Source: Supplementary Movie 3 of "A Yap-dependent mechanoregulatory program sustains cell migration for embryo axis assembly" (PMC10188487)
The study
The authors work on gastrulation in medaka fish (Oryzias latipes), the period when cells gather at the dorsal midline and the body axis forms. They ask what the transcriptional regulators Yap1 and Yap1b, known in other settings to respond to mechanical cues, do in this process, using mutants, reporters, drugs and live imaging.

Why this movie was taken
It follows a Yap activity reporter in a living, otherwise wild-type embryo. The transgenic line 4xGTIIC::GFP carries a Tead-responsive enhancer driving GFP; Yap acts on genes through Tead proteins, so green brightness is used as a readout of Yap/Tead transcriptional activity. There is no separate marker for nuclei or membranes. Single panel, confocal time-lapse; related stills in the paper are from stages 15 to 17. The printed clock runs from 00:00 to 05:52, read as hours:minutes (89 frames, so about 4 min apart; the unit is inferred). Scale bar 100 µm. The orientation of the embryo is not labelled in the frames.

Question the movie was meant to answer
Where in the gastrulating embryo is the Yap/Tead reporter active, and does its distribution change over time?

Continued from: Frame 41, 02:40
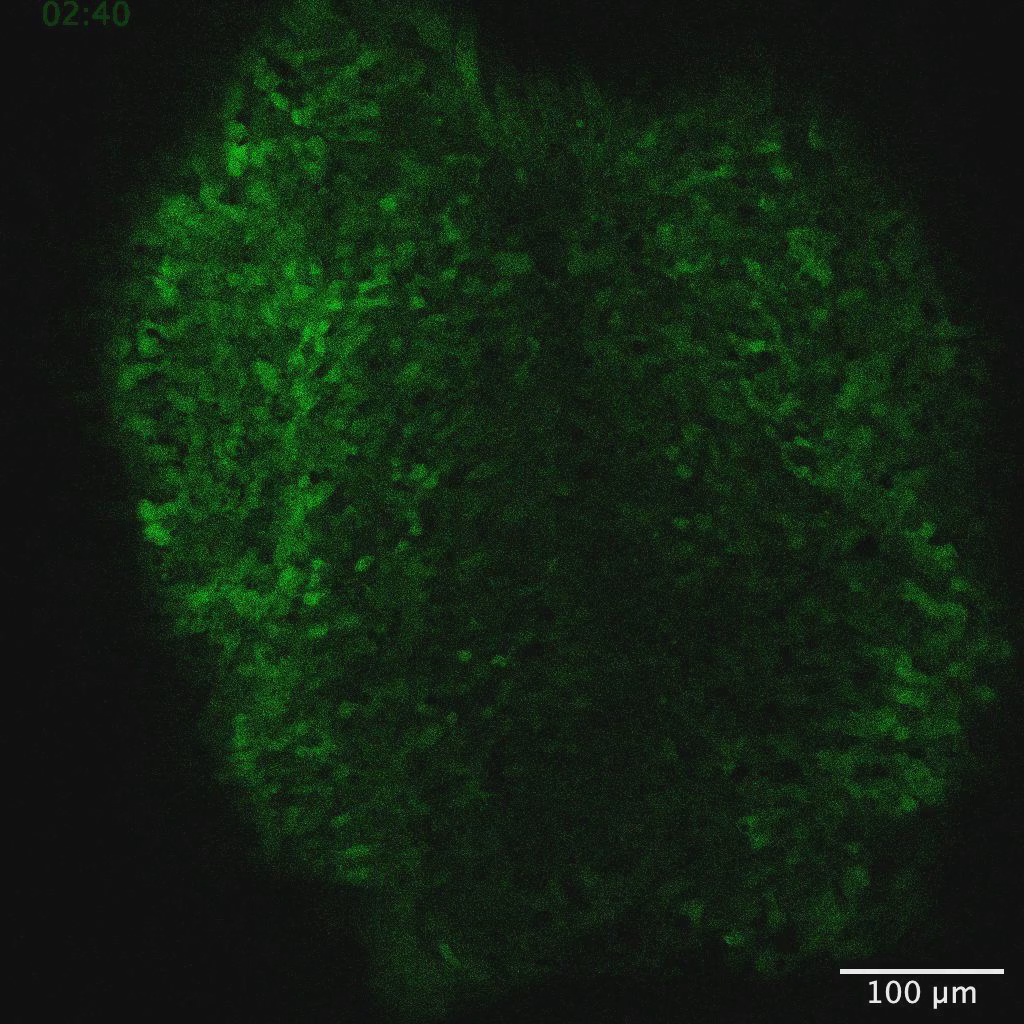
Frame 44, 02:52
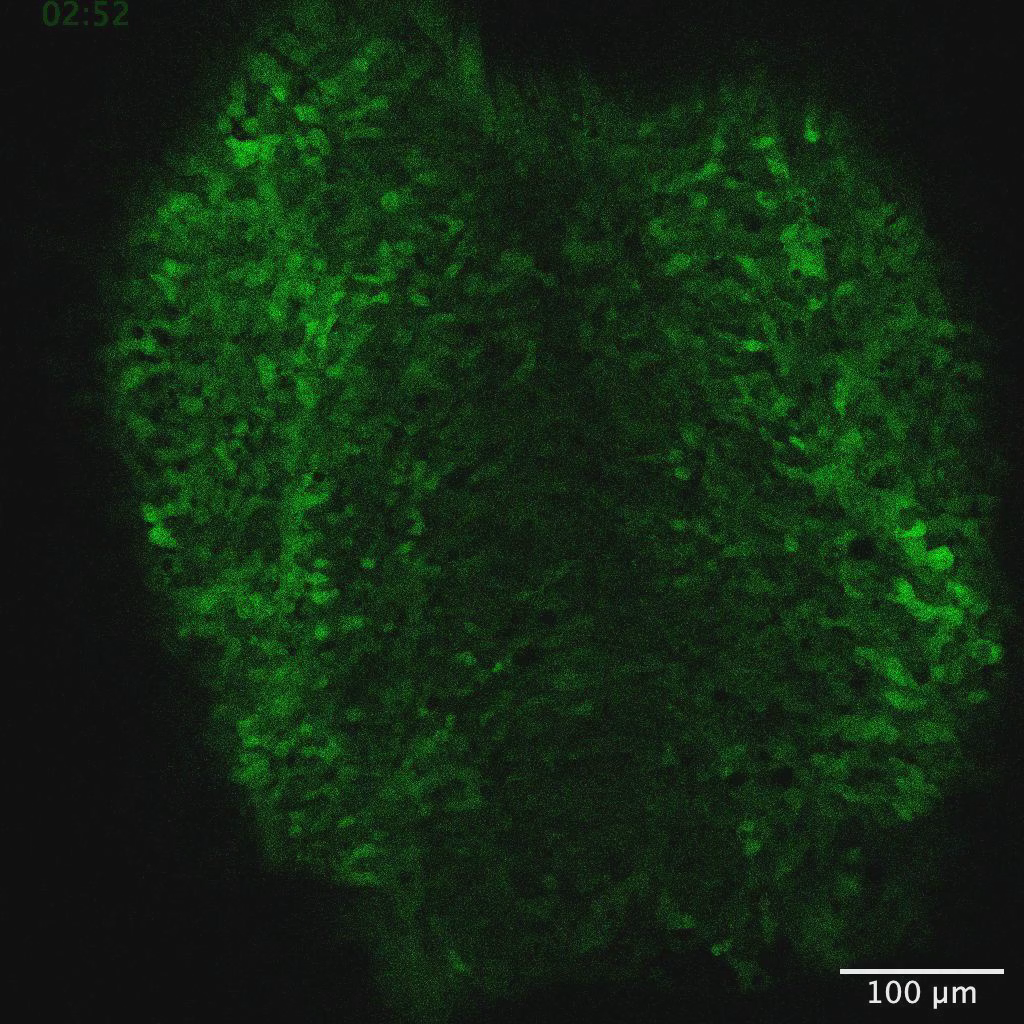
The positive cells on the opposite flank almost certainly kept their GFP through the apparent loss at 02:40. Signal returns within 4 minutes and then holds, and the same angular cell and branched chain at the margin reappear with nearly unchanged outlines. They were present in the same place and equally sharp at the dimmest moment, so Yap/Tead output did not pulse. A brief loss of light from that side explains this better than a shift to another depth, which should have changed or blurred the profiles.

Convergence continues slowly: over 12 minutes the GFP-negative gap moves roughly 2-4 µm inward, and a few cells on the first flank move about 2-3 µm the other way. Each step is near the measurement limit, but their opposition fits continued narrowing.

Many small, rounded dark profiles now stand out on both flanks and beside the midline. They may be reporter-negative cells or spaces between cells, which this signal cannot distinguish. Within the dim corridor, faint profiles lie across the presumed axis, as expected of mediolaterally elongated, intercalating cells, but no neighbour exchange is resolved. The midline still shows no strong reporter activity.

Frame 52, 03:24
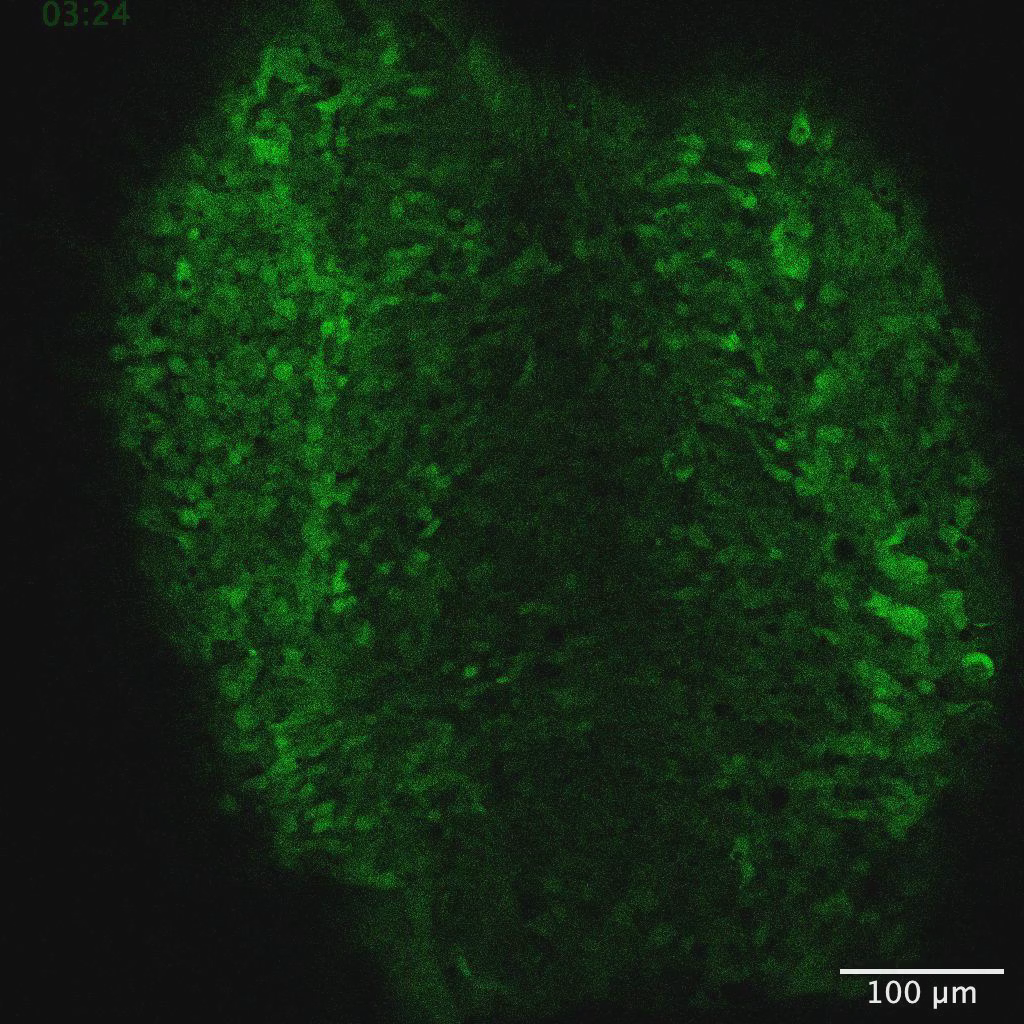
Convergence is still working as an inward flow, and the changing pattern is explained better by flank tissue moving in than by Yap/Tead activation at the midline. Over 32 minutes, tissue across both flanks advances about 7-12 µm and some strong marginal cells 15-20 µm. The GFP-negative gap advances about 11 µm, while the ring-shaped cell and a slender cell beside the midline hardly move. The flanks now move nearly as blocks, with most of the slowing close to the midline. Flank tissue is therefore catching up with nearly stationary axial tissue, which must absorb it by packing, thickening or lengthening; cells on the opposite flank do separate along the presumed axis by about 5% per hour.

A strong pair at the first flank's margin dims and breaks into smaller profiles as it moves inward; these cells may be leaving the optical section, so this does not establish falling activity. At the opposite margin, a bright shell around a dark centre sharpens early in the interval and persists. It could be a rounded or dying cell, or a positive cell wrapped around a negative one; GFP alone cannot decide. The midline remains low in reporter.

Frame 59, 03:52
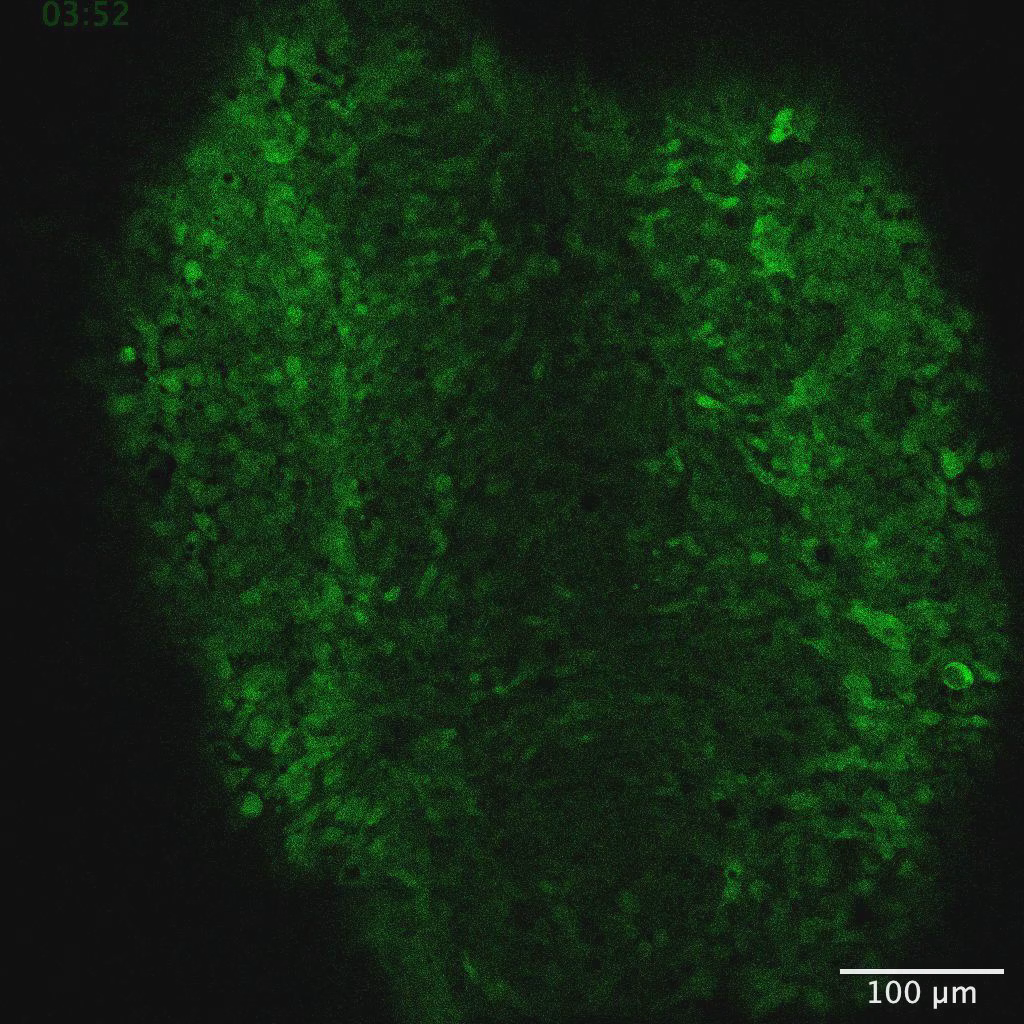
Both flanks keep converging on the midline, and the tissue still moves as a body. In 28 minutes the first flank's band advances about 9-12 µm and the GFP-negative gap opposite about 12 µm, with strong cells behind it covering 12-14 µm. The ring-shaped cell moves about 4-6 µm. The slender cell beside the midline, nearly stationary before, now moves about 6-7 µm inward, so convergence probably reaches closer to the axis. No new Yap/Tead activity appears there.

At the first flank's margin, branched and rounded positive cells become separated by dark spaces over several frames, as expected of loose mesenchyme arriving from lateral tissue; a deeper section could also reveal it. That flank as a whole loses about a tenth of its signal in the last 4 minutes, too fast for GFP turnover and so not a fall in activity.

The opposite margin's bright shell closes into a complete ring about 18 µm across and travels with its neighbours. Its persistence without fragmenting argues against rapid apoptosis, but its identity remains open. One of the strong cells beside it fades gradually, through loss of focus or dilution. Near one end of the same flank, a compact positive cell instead brightens by about a quarter as it moves inward, gradually enough for new GFP, though focus could contribute.

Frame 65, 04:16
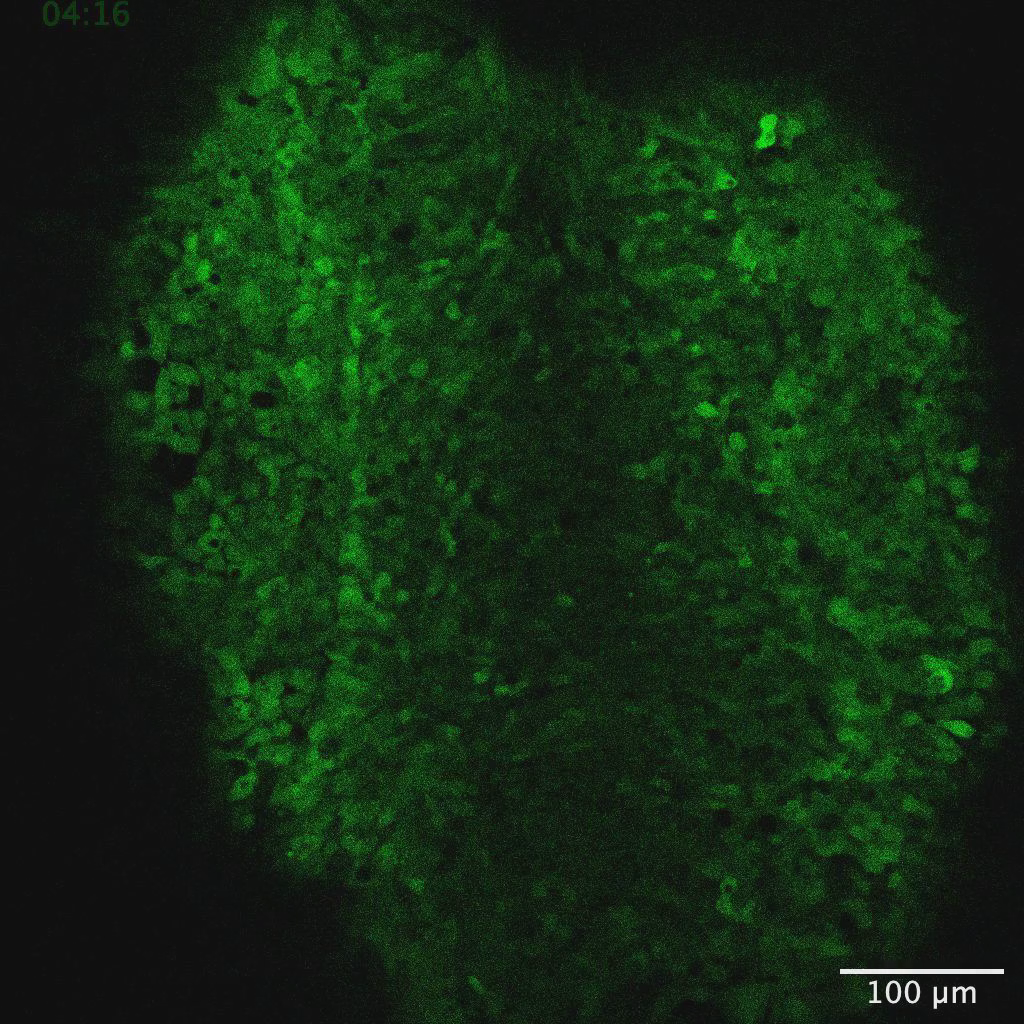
Convergence continues, and the first flank's lateral tissue now loosens as it moves. Over 24 minutes its positive band advances about 6-8 µm. Opposite, the GFP-negative gap and a strong marginal cell advance about 9-11 µm and the bright-shelled cell about 12 µm. On that side even the inner flank tissue now moves about 6 µm, and only cells at the midline itself barely shift, so the moving front has come closer to the axis. The outer tissue is still gaining on it.

At the first flank's margin, dark spaces open progressively around a cluster of rounded positive cells. Another appears within the sheet by 04:00, enlarges to about 15 µm, and persists through a brief flank-wide dimming at 04:04. They are probably fluid-filled spaces between loosely attached mesenchymal cells, though reporter-negative cells or a drifting optical section could look the same.

Near one end of the dim corridor, faint slender profiles run along the presumed axis rather than across it, perhaps marking axial tissue organizing lengthwise. A compact positive cell at that end of the opposite flank keeps brightening, by about a fifth, a gradual rise that fits new Yap/Tead-driven GFP but could be focus. The midline shows no new strong reporter activity.

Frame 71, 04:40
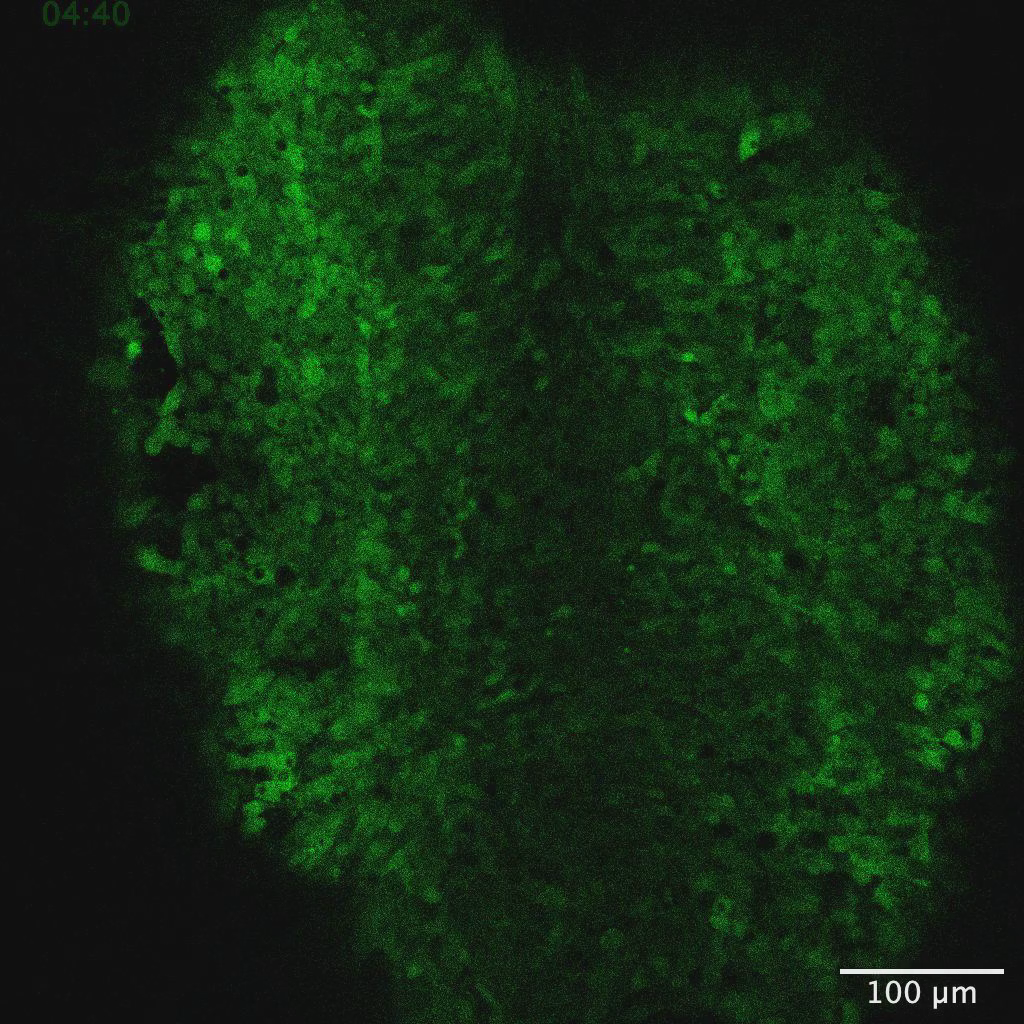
Convergence continues, but the first flank's margin is now opening up. The separate dark spaces there merge step by step into two smooth-edged cavities, the larger about 60-70 µm long, while the positive cells between them are drawn into a narrow bridge. Merging favours fluid-filled spaces over reporter-negative cells. The inner rim advances roughly 9 µm while a bright cell on the outer side moves about 4 µm, so departing mesenchyme probably leaves the gap behind; a drifting section could exaggerate it.

That flank's band moves about 6-8 µm inward and cells opposite about 7-11 µm. On the opposite flank, cells near one end of the presumed axis shift little along it, but those near the other end about 10 µm or more. This continues the lengthening of that flank, at about 4-5% per hour; the first flank hardly lengthens, so tilt could contribute to the difference.

The bright shell changes abruptly at 04:20, collapsing within one frame from an 18 µm ring to a compact solid body about 11 µm across, which then shrinks to about 9 µm and briefly shows dark spots. Condensation and shrinkage fit a dying cell, although a cut through its cap could look similar. The midline still shows no strong Yap/Tead reporter activity.

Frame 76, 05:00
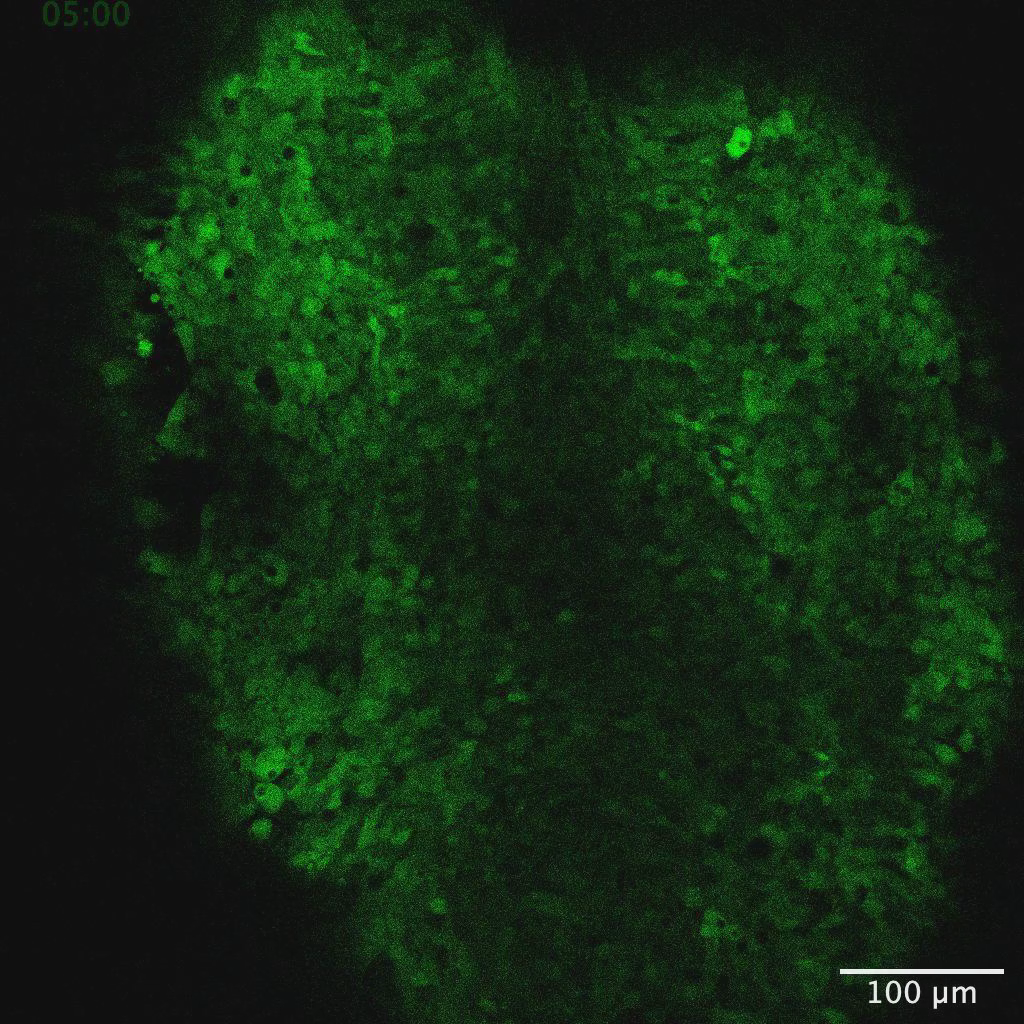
Convergence continues at a similar pace on both flanks, and Yap/Tead activity still does not appear at the midline. Over 20 minutes, a patch of strong cells and the GFP-negative gap on the opposite flank each move inward about 8-9 µm. On the first flank, the inner rim of the cavity and a ring-shaped cell beside it move about 8 µm. Nearer the axis, slender positive cells point toward the midline, as expected of mediolaterally polarized cells, though no neighbour exchange is resolved.

The lower marginal cavity enlarges along the flank, and the positive cells separating it from the upper one shrink to a tapered wedge, probably under tension or by retracting. The bright outer cell now moves about 7 µm, nearly matching the rim, so the upper gap travels with the tissue; this weakens my idea that inward departure alone opens it.

A compact strong cell at the end of the opposite flank regains full brightness by 04:44 and stays bright. It is the cell that had brightened steadily since about 03:20, and it was dimmer only at 04:40 along with its surroundings, so this return is not newly activated Yap/Tead; its level is now steady.

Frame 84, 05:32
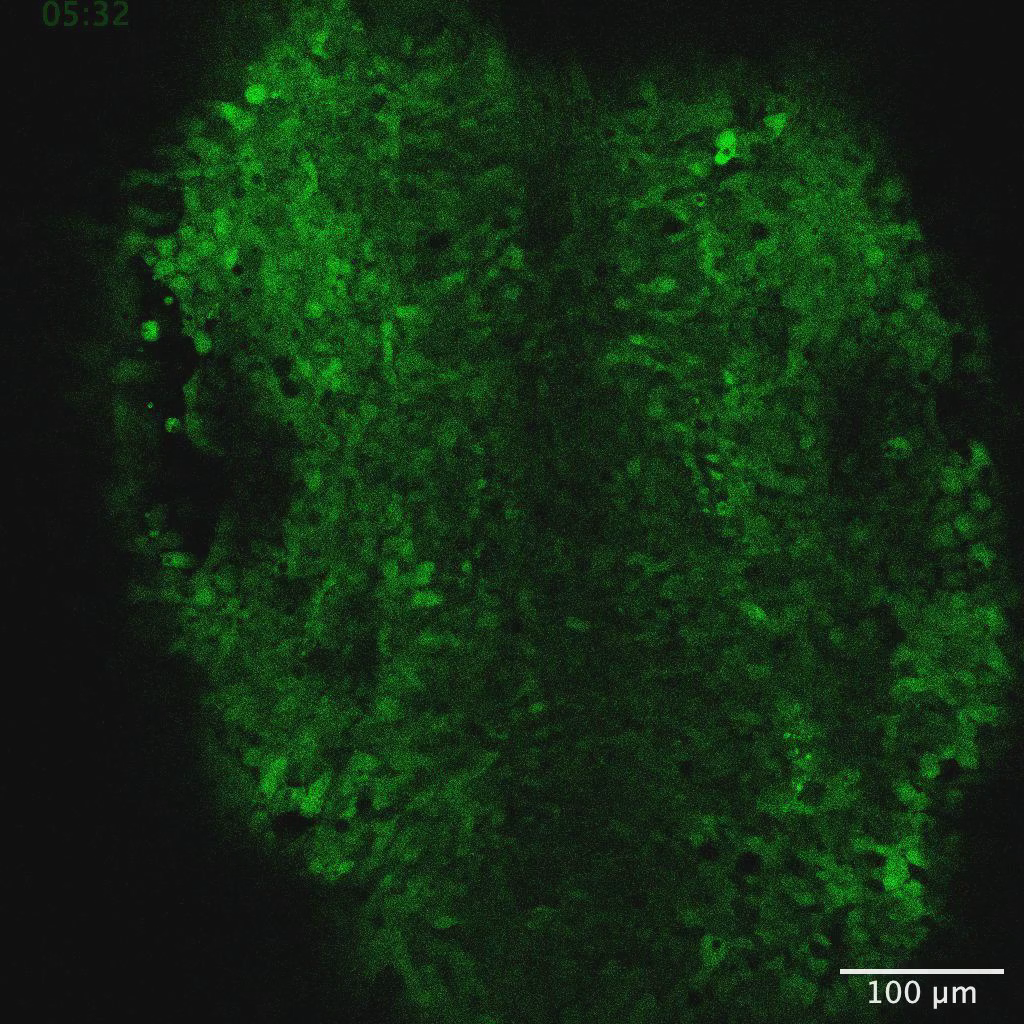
Convergence continues, and the first flank's two marginal cavities have joined into one about 170 µm long. The wedge of positive cells between them does not disappear: its free tip folds back until, between 05:24 and 05:32, it lies as a thin strip along the inner rim, as if it recoiled or retracted after losing its outer attachment. A small rounded positive body stays at its tip, and others lie inside the cavity, probably shed or detached cells. A dark hollow also deepens at the opposite margin, at about the same axial level. Opening on both sides makes local damage less likely and favours shared morphogenesis or tissue tension, though a deeper section could expose both.

Strong cells on the opposite flank and the inner edge of its marginal group advance about 7-12 µm inward, and a small positive cell beside the midline on the first flank about 12 µm, so convergence now clearly reaches the axis.

On the opposite flank, a row of bright puncta a few micrometres wide builds from 05:04 and persists, perhaps apoptotic fragments or cell processes cut crosswise. A branched marginal cell brightens within 12 minutes, more likely entering focus than newly activating Yap/Tead. The midline stays dim.

